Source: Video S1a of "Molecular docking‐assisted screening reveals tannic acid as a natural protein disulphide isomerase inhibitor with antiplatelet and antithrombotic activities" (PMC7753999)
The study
The authors look for plant polyphenols that bind protein disulphide isomerase (PDI), an enzyme that takes part in platelet activation. They test one of them, tannic acid, on human platelets and in living mice.

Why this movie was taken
It belongs to the laser-injury thrombosis experiment. Wild-type C57BL/6 mice received tannic acid (5 mg/kg) or saline into the abdomen before injury. Under anaesthesia, a cremaster muscle arteriole (30-50 µm in diameter) was injured with a pulsed laser and filmed by intravital microscopy. Two videos accompany the experiment; neither the caption nor the frames say which treatment this one shows. Green is fluorescence of DIOC6, a dye infused through the jugular vein to label platelets, displayed above background (colour bar 777 to 2781); grey is the transmitted-light view of the tissue. Single panel, 400 frames, about 0.7 s apart by the printed clock, 0 to 4 min 39 s. Scale bar 10 µm.

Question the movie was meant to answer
How does the platelet signal at the injured site change in size and brightness over time after the laser injury?

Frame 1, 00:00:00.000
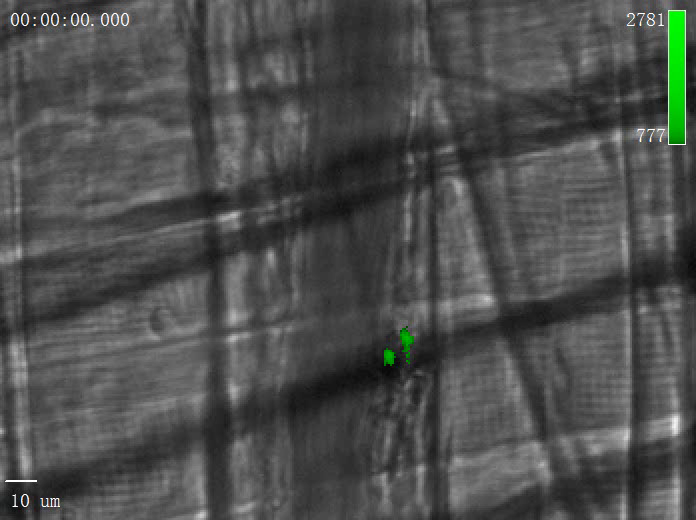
The system is a living arteriole in mouse cremaster muscle, poised to seal damage to its wall. Its lumen runs lengthwise through the field as a smooth, smeared channel, as expected of red cells moving too fast to resolve. Endothelium and smooth muscle line its edges, and striated muscle fibres surround it.

Intact endothelium normally keeps platelets circulating by releasing nitric oxide and prostacyclin. In other laser-injury studies, activated endothelium and locally generated thrombin capture platelets, which release ADP and thromboxane to recruit more. Their αIIbβ3 integrins then bind fibrinogen and link them together, while flow strips away loosely held cells. Endothelium and platelets also release PDI, which rearranges disulphide bonds in surface proteins such as integrins and supports both platelet and fibrin accumulation. Tannic acid, a candidate PDI binder, might therefore limit growth, but this mouse's treatment is not stated.

At clock zero, only two small DIOC6-positive patches lie along one vessel wall, the larger about 10 µm long, and most of the lumen has no signal above threshold. They are probably the first few platelets held at the injury. DIOC6 is not platelet-specific, so dye in damaged wall cells or a leukocyte could contribute. One frame cannot show whether the patches are stably attached, or exactly when the laser fired.

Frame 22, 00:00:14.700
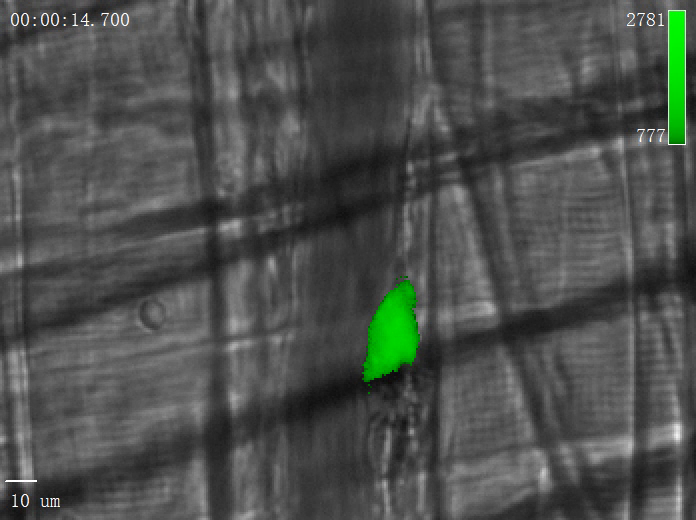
Platelets are now accumulating on the injured wall faster than flow removes them, building a thrombus into the lumen. The two first patches stay in place and, with a third that appears beside them at about 2 s, merge within about 5 s; this shows stable attachment and makes a passing leukocyte or dyed wall cells alone an unlikely source. Growth is then continuous: the outline covers about 140 µm² at 4 s, 240 µm² at 10 s and 400 µm² at 14.7 s. From about 10 s the mass also lengthens along the wall by roughly 10 µm at one end, where small specks appear and are soon filled in, while the other end hardly moves. By 14.7 s it spans roughly 33 by 17 µm.

DIOC6 signal also rises inside the mass, probably because platelets stack in depth and pack closer. Such rapid growth fits thrombin, ADP and thromboxane recruiting platelets through αIIbβ3, though none of these is labelled here. Blood still streaks past the narrowed side, so the vessel is not closed. No large piece breaks away. Flow direction is unclear, so the extending end cannot be called upstream or downstream.

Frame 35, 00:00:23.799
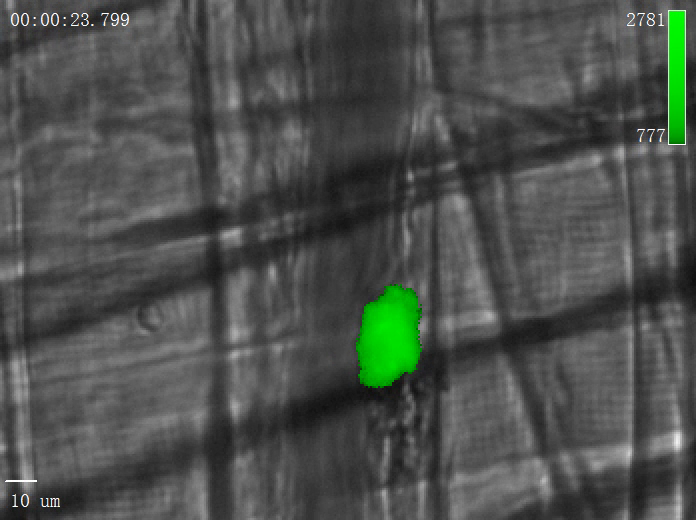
The thrombus has changed its way of growing: it now thickens into the lumen and fills in rather than extending along the wall. Its length stays near 33 µm, while its lumen-facing side moves in by a few micrometres and its tapered ends become blunt, giving a fuller mass about 21 µm across. DIOC6 signal in the core keeps rising, probably from platelets stacking in depth and perhaps from packing closer. Out-of-focus platelets could also widen the thresholded outline.

Platelets hold less firmly at the narrow lumen-side tip. From 17.5 to 20.3 s a small DIOC6-positive speck lies just beyond it and drifts about 6 µm farther away along the vessel, and it is gone by 21 s. It is probably a platelet or small cluster shed there, or one briefly tethered, and its drift suggests that this end is downstream. Just past that end, unlabelled granular material along the wall looks sharp rather than smeared, probably slowed red cells sheltered by the thrombus, though damaged wall could look similar. Blood still streaks through the remaining lumen.

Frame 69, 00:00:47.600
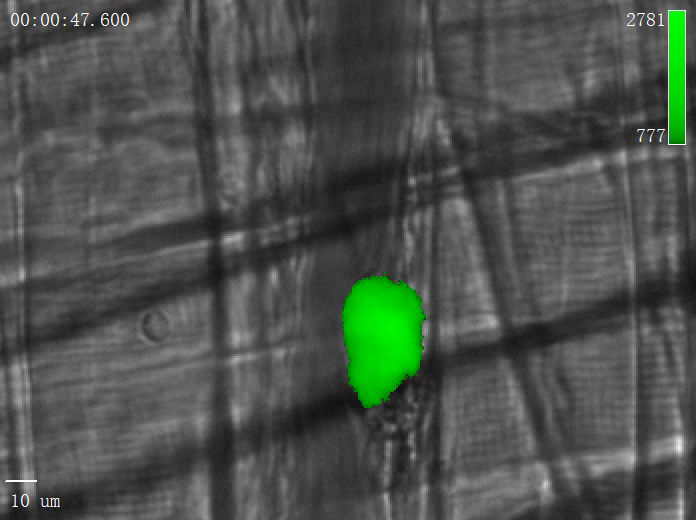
The thrombus is still gaining more platelets than it loses, and it now grows in length and thickness together, from about 33 by 21 µm to roughly 42 by 26 µm. Its outline expands more gradually than in the first burst. Its broad end bulges farther into the lumen, while from about 31 s the opposite end extends a small, ragged tip that shifts shape before filling into a smooth taper by 47.6 s. Platelets there probably attach loosely at first, then become linked as others join.

This tail reaches over the unlabelled granular zone, which strengthens the guess that this end is downstream, where slower flow would let platelets stay, though flow direction remains unproven. The bright DIOC6 core also enlarges, consistent with deeper stacking or tighter packing, while the rim stays dimmer, as expected where the platelet layer is thinner. Blood streaks still bend past the mass, so the arteriole is narrowed but open, and no large piece is seen leaving.

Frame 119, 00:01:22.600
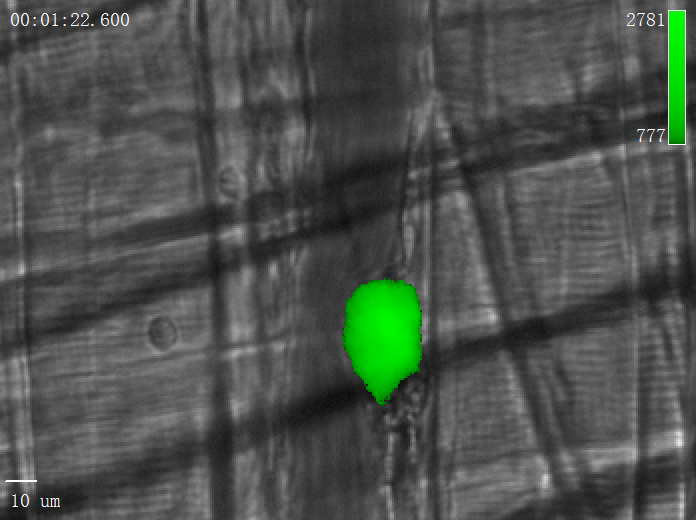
The thrombus reaches its largest size and then begins to lose it: platelets are still added, mostly at the tapered tail, until about 1:14, when the outline covers nearly 1000 µm² against about 870 µm² before and the mass is about 48 µm long. The body keeps its width near 27 µm, and the DIOC6-bright core brightens slightly and then levels off from about 1:02. Between about 1:17 and 1:20.5 the ragged, dim tail thins and drops away, taking the outline down by about a fifth and leaving a short point and a body of 39 by 26 µm.

Tail platelets are clearly held more weakly than the body. At about 52 s the neck of the tail breaks; a clump about 5-6 µm across stays near it on a thin strand, drifts about 6 µm away over the next 5 s and is gone by 58.8 s. This is shedding rather than compaction, and its direction makes a downstream position for the tail likely. The later shortening is so quick that flow probably stripped those platelets too, although no fragment is seen leaving then.

Other work describes non-occlusive thrombi growing fast, shrinking and then stabilising, with a strongly activated core beneath a loosely held shell (PMC13004377). The steady body and unstable tail fit that pattern, but neither activation nor fibrin is labelled here.

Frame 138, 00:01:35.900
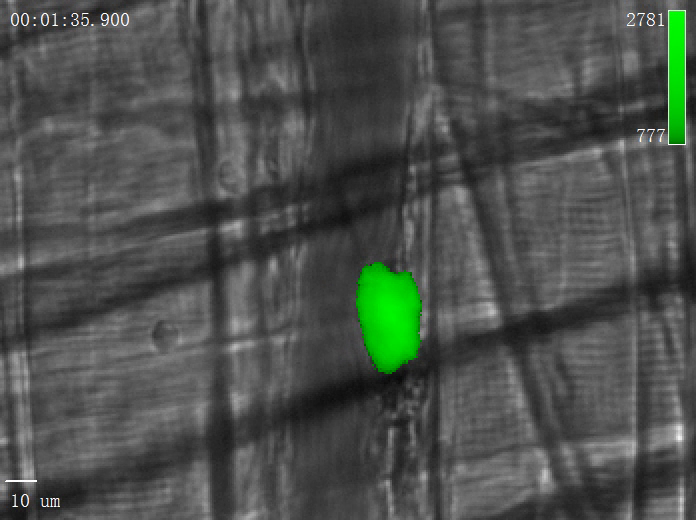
The thrombus is now losing platelets faster than it gains them: the loss that began at the tail spreads to the lumen-facing rim, and the outline shrinks from about 39 by 26 µm to 36 by 21 µm, a quarter of its area. Nearly all of this happens between about 83 and 89 s, when the tapered tail shortens to a blunt end and the lumen-facing side draws back by roughly 4 µm, slightly widening the path for blood. A faint speck lies just beyond the tail at 1:26 and is gone in the next frame. A small point briefly returns at the tail, then rounds off by 95.9 s.

Loss of the outer rim around a persistent DIOC6-bright core fits flow stripping loosely held platelets. No sizeable detached piece is seen, so platelet contraction, through actomyosin pulling on integrin links, could also contribute, as could a small focus change.

The opposite end instead moves out by about 3-4 µm relative to the surrounding muscle and is notched. Platelets may be joining there, or the mass may be deforming; it is being remodelled, not simply shrinking evenly.

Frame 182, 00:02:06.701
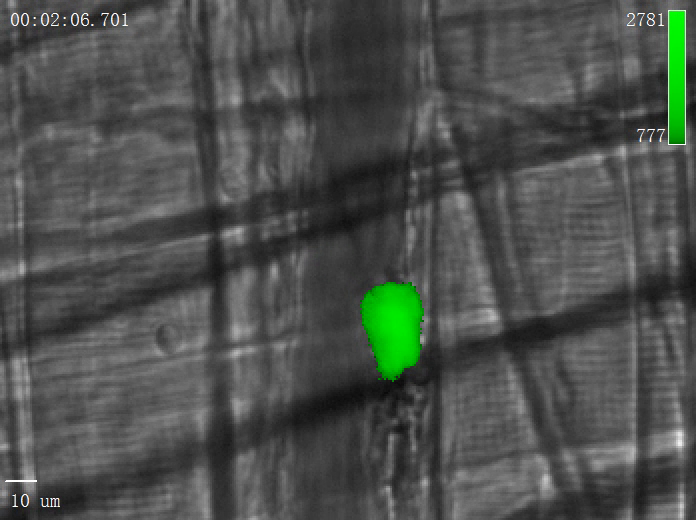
The thrombus is losing platelets from its rim in small visible shedding events, though most of it stays anchored at the injury. The lobe at the end opposite the tail is gone by about 1:40, as the lumen-side corner of the tail turns ragged; at 1:42.2 faint DIOC6-positive specks lie about 10 µm beyond the tail, and the body is down to about 34 by 19 µm by 1:46.

From about 1:51 a dim bulge on the lumen-facing side moves tailward. It reaches the tail's lumen-side corner and frays at 1:55.5, and 0.7 s later the corner is smooth again while a speck 4-5 µm long lies roughly 10 µm beyond it, gone in the next frame. Flow has probably carried loosely linked platelets along the surface and pulled a small cluster off the tail, which supports that end being downstream; a passing labelled leukocyte is less likely. A second bulge then forms at the lumen-side shoulder opposite the tail, and the mass ends near 32 by 20 µm, against 36 by 21 µm before, with a slimmer tail end.

The DIOC6 core also dims by about an eighth. Contraction alone should concentrate the dye, so dimming together with shrinkage favours platelet loss or a thinner stack, although bleaching or falling dye levels could contribute.

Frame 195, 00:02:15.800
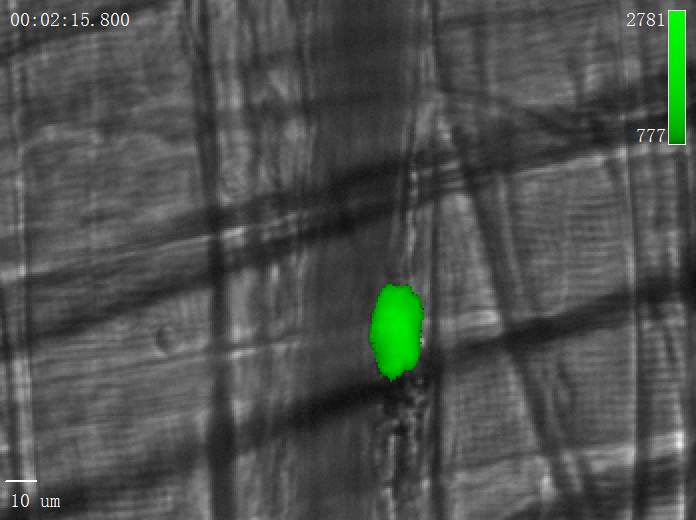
The thrombus loses or pulls in its most exposed platelets, then settles again, with the wall-side anchorage intact. Nearly all the change comes in the first 3 s: the shoulder bulging into the lumen at the end opposite the tail shrinks by 2:08 and is gone by 2:09.5. The body narrows from about 20 to 17 µm while its length stays near 30 µm, and it then holds a nearly steady oval to 2:15.8.

The most lumen-facing point also moves from that shoulder to mid-body, toward the tail. Flow probably drags loosely held platelets along the surface in that direction, which modestly supports the tail being downstream, although uneven contraction could produce the same shift. No fragment is seen leaving, but single platelets could go undetected.

The DIOC6 core shows no clear further dimming, so this step mainly trims the rim. The persistent core fits firmer platelet links near the wall, perhaps aided by fibrin, which is unlabelled. Streaming blood gains slightly more room.

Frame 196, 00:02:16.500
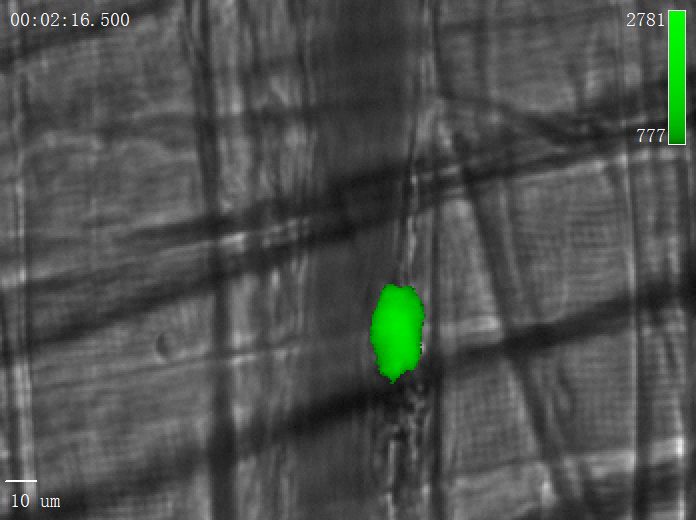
The thrombus holds steady over this 0.7 s, with no sign of a new burst of platelet capture or shedding. Its body remains about 30 by 17 µm, and the DIOC6-bright core keeps its extent and brightness, so the anchored mass persists after the recent loss of its exposed shoulder. The tail end becomes about 1 µm more pointed, but a change that small is no larger than the usual flicker of the outline and does not show that platelets are joining there.

The surrounding muscle and vessel-side landmarks shift together by about 1.5-2 µm along the vessel, probably from breathing, pulsation or a weak muscle twitch. The thrombus outline does not follow this fully; unless the two channels were exposed at slightly different moments, it may be deforming a little. Micrometre-scale edge changes here should therefore not be read as platelet gain or loss. Blood still passes the unblocked side.

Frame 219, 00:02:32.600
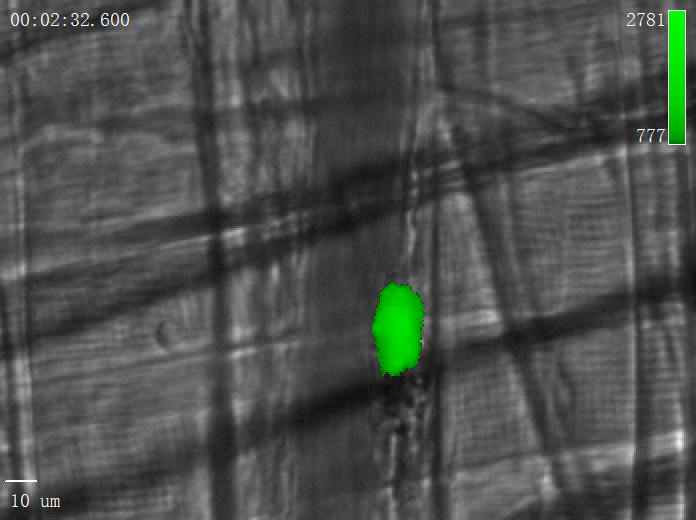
The thrombus stays in near balance: over 16 s its platelets hold to the injured wall with little net gain or loss. The body goes from about 31 by 17 µm to 29 by 16 µm, mostly because the tail's small point blunts and the lumen-facing side draws in slightly. These changes barely exceed the outline's flicker and the tissue's movement, so they show at most slow trimming or tightening, far gentler than the earlier loss of the shoulder.

The DIOC6 core looks slightly dimmer by the end. A thinner platelet stack could cause this, but so could bleaching, dye loss or a focus change, and with the outline almost fixed the dimming alone cannot show platelet loss.

Unlabelled granular material past the tail rearranges and reaches a little farther into the lumen, so it is probably at least partly slow, mobile blood cells rather than only damaged wall. That fits sheltered flow there. Most of the lumen still looks smoothly smeared, as expected of continuing flow.

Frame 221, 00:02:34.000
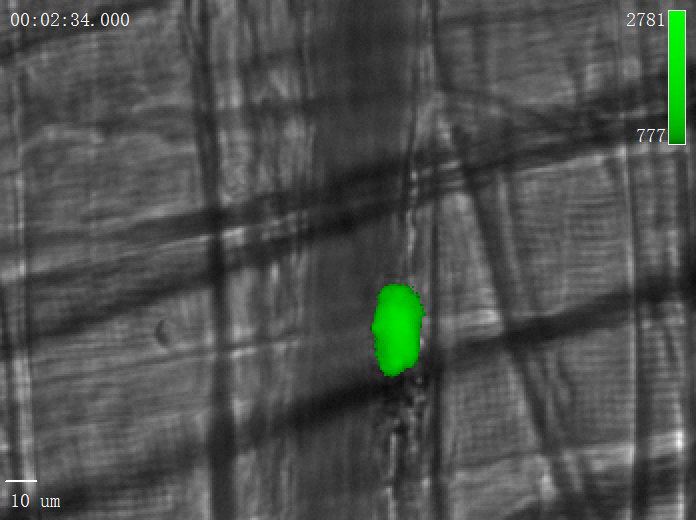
The thrombus remains in balance over these 1.4 s, with no visible burst of platelet capture or shedding. Its body stays near 29 by 16 µm and the DIOC6-bright core keeps its extent and brightness, so the slight dimming suspected earlier does not progress here, though the interval is too short to reveal slow loss. The wall-side edge near the tail draws in by about 1 µm, which is within the outline's usual flicker and does not show that platelets left.

The surrounding muscle shifts by less than 1 µm and largely returns, probably with breathing or the pulse, while the platelet mass keeps its place on the wall. The granular material past the tail stays in the same sheltered zone with only small rearrangements, as expected if slow blood cells linger there. The rest of the lumen still looks smeared, so blood is probably still flowing past.

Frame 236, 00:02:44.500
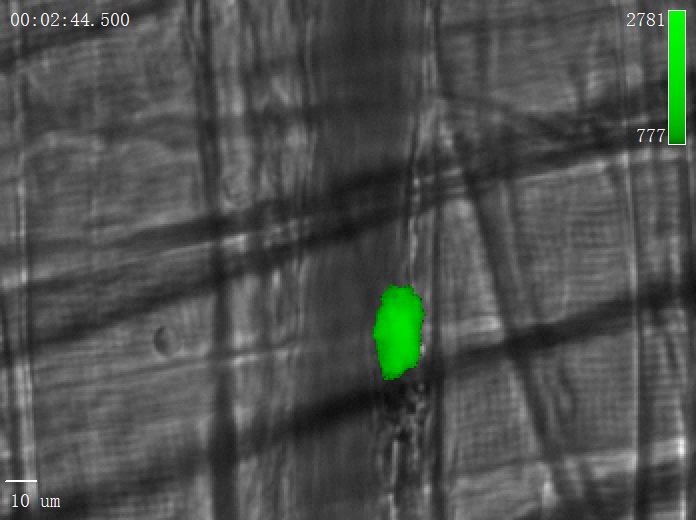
The thrombus is still in near balance: its platelets remain anchored to the injured wall, with no clear net capture or loss over these 10.5 s. Its body stays about 29 by 16 µm, and no labelled fragment appears beyond it. The tail lengthens by about 1 µm near 2:39 and then draws back. Its end stays slanted, with the wall-side corner cut away, which could reflect a few platelets shifting or leaving, but this barely exceeds the outline's flicker.

The DIOC6-bright core looks slightly smaller, with a dimmer, patchier border. The platelet layer may be thinning at its margin while the base holds, although bleaching or focus change could do the same. By the end, the surrounding muscle has moved 1.5-2 µm along the vessel and the thrombus follows by about 1 µm, so its shift is probably tissue motion, not sliding along the wall. Granular material still rearranges past the tail, consistent with slow blood cells there, while the smeared lumen suggests continuing flow.

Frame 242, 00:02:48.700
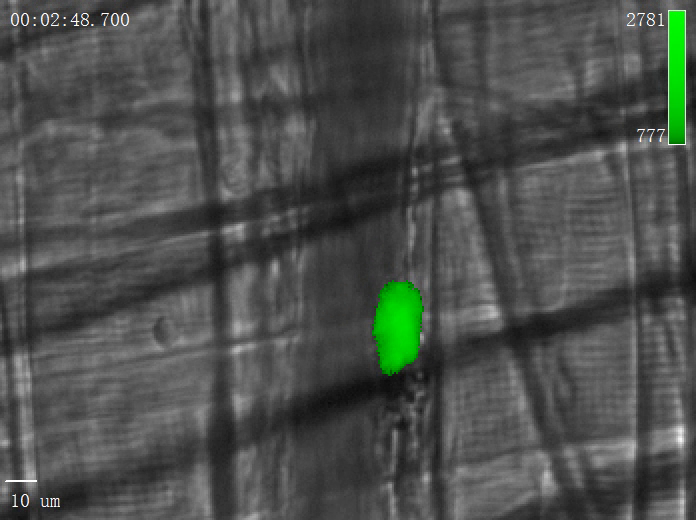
The thrombus remains in near balance: its platelets stay linked to each other and to the injured wall, with no clear net capture or loss over 4.2 s. The body stays near 29 by 16 µm, the tail keeps its slanted end, and the DIOC6-bright core shows no clear further dimming, so the marginal thinning suspected earlier does not visibly advance.

The main change is tissue motion. Muscle across the vessel drifts about 2-3 µm along it, away from the tail side, while the thrombus barely moves until the final 0.7 s, then shifts about 1.5 µm the same way with its shape intact. Muscle beside the injured wall moves by a similar amount, so the platelets are probably carried with their wall rather than sliding along it. Breathing or a weak muscle contraction could drive this, with layers at different depths moving unequally.

Granular material lingers past the tail, and the still-smeared lumen suggests continuing flow.

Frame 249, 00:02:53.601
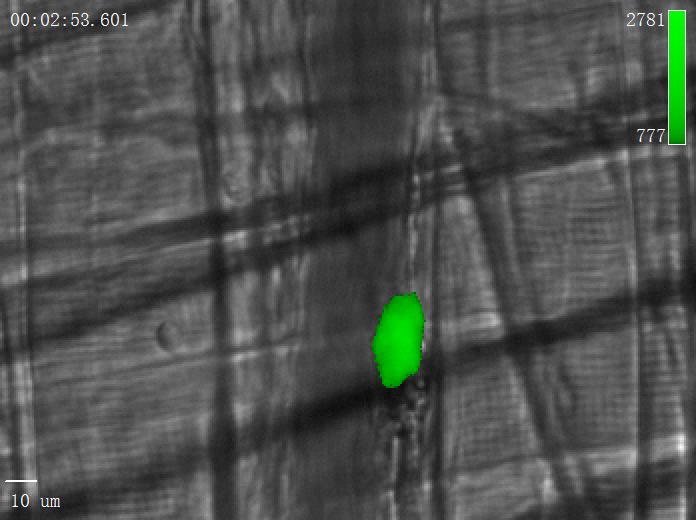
The thrombus stays anchored and keeps most of its platelets, but its exposed face is being reshaped. From about 2:52 the lumen-side shoulder at the end opposite the tail slopes away, leaving an oblique end that points along the wall, and the most lumen-facing point moves slightly toward the tail. The body still measures about 30 by 16 µm, so any loss is small. Flow may be dragging or stripping rim platelets there, a weaker version of the earlier shoulder loss, although uneven contraction or wall tilting could give the same slant. No labelled fragment is seen leaving, and the DIOC6-bright core shows no clear dimming.

The tissue briefly defocuses near 2:50, then muscle beside the injured wall moves about 2-3 µm toward the tail side, reversing its earlier drift. The thrombus moves roughly 4 µm the same way, so it is probably mostly carried with its wall; the small excess could be deformation and does not establish sliding. The smeared lumen still suggests flow.

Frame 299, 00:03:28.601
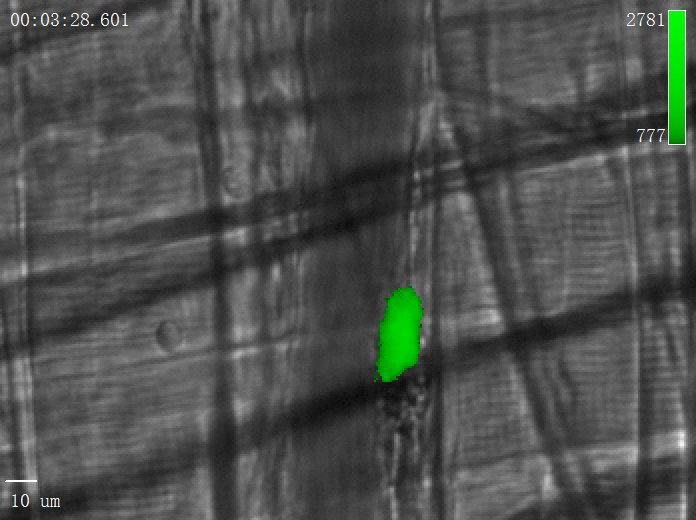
The thrombus keeps its wall-side base while platelets at its flow-exposed face shift toward the tail and a few are shed. Its length stays near 31 µm, and its outline thins from about 16 to 14 µm across.

The reshaping is staged. The lumen-side bulge sits at mid-body at 2:53, lies nearer the tail by 3:11 to 3:17, and has flattened by 3:29, leaving a small point at the tail's lumen-side corner. A nub forms at the tail at about 3:00, and faint DIOC6-positive specks lie just beyond it at 3:05 and are gone by 3:11. Flow probably drags loosely linked rim platelets along the surface and sheds some from the tail, which further supports that end being downstream.

How many platelets leave is uncertain. The DIOC6 core dims by about a tenth, and the display hides anything below a fixed level, so a thin rim can drop out of view as the dye fades. The area brighter than a fixed fraction of the core hardly changes, so much of the thinning may be fading from bleaching or dye loss rather than loss of platelets; contraction or tilting could also narrow the mass. Granular material lingers past the tail, and the smeared lumen still suggests flow.

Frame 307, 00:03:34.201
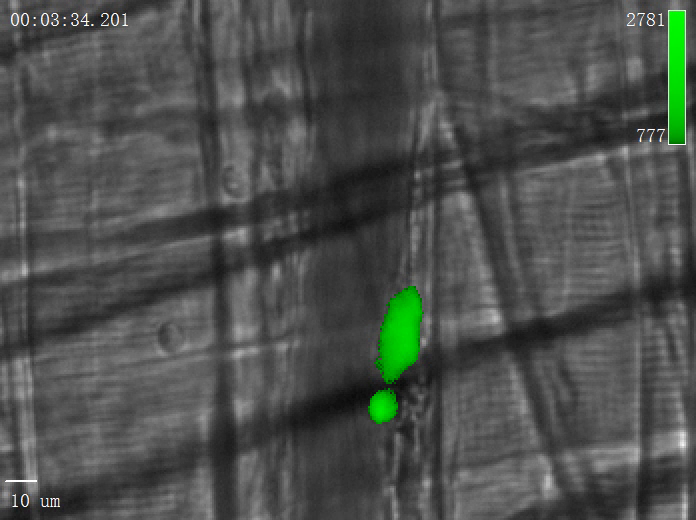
The thrombus keeps its platelets in near balance, about 30 by 13 µm with a steady DIOC6-bright core, while a separate labelled cell or cluster appears beside its tail. This body is round, about 9-10 µm across, and lies 2-3 µm beyond the tail; it was absent 0.7 s earlier. A shed fragment that large should leave a clear deficit, yet the thrombus shows none, so this is more probably a leukocyte. Leukocytes also take up DIOC6, which gathers in mitochondria. A platelet cluster from elsewhere or out of focus remains possible.

Its crisp outline suggests slow movement, perhaps in sheltered flow or during brief adhesion. In other studies, leukocytes bind platelets through P-selectin and PSGL-1, but one frame cannot show capture here.

By 3:31 the lumen-side shoulder opposite the tail slopes back slightly, perhaps from minor rim loss or deformation. The tail has a ragged, dim edge only at the end, too brief to establish shedding.

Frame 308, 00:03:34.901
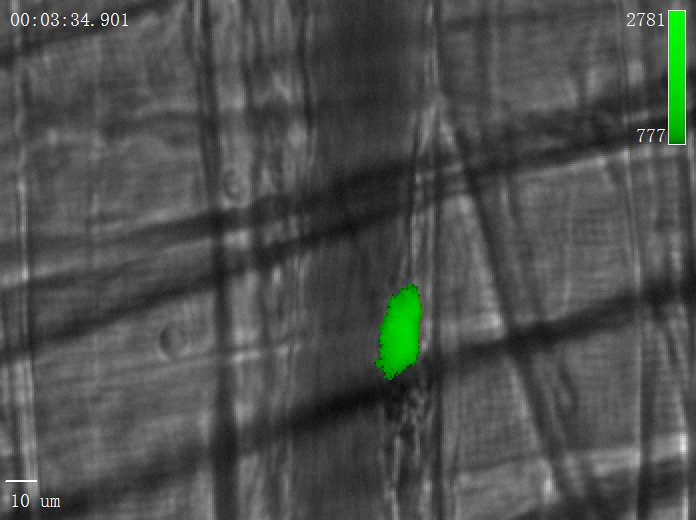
The round labelled body beside the tail did not stay: it is gone 0.7 s later, so it was probably a blood-borne cell passing by rather than one held by the thrombus. No matching signal appears elsewhere, and the platelet mass shows neither a gain that would suggest it joined nor a deficit to suggest it broke away. This still favours a leukocyte, although a circulating platelet cluster remains possible. If it left past the tail, it covered at least about 35 µm, averaging more than 50 µm/s; it could also have left the focal plane. The earlier suggestion of brief adhesion is therefore weakened, though not excluded.

The thrombus stays near 30 by 14 µm with a steady DIOC6-bright core. Its tail blunts and the lumen-side corner protrudes by about 1 µm, within usual flicker. Muscle across the vessel moves about 1.5 µm toward the tail side while the thrombus barely shifts, consistent with tissue motion.

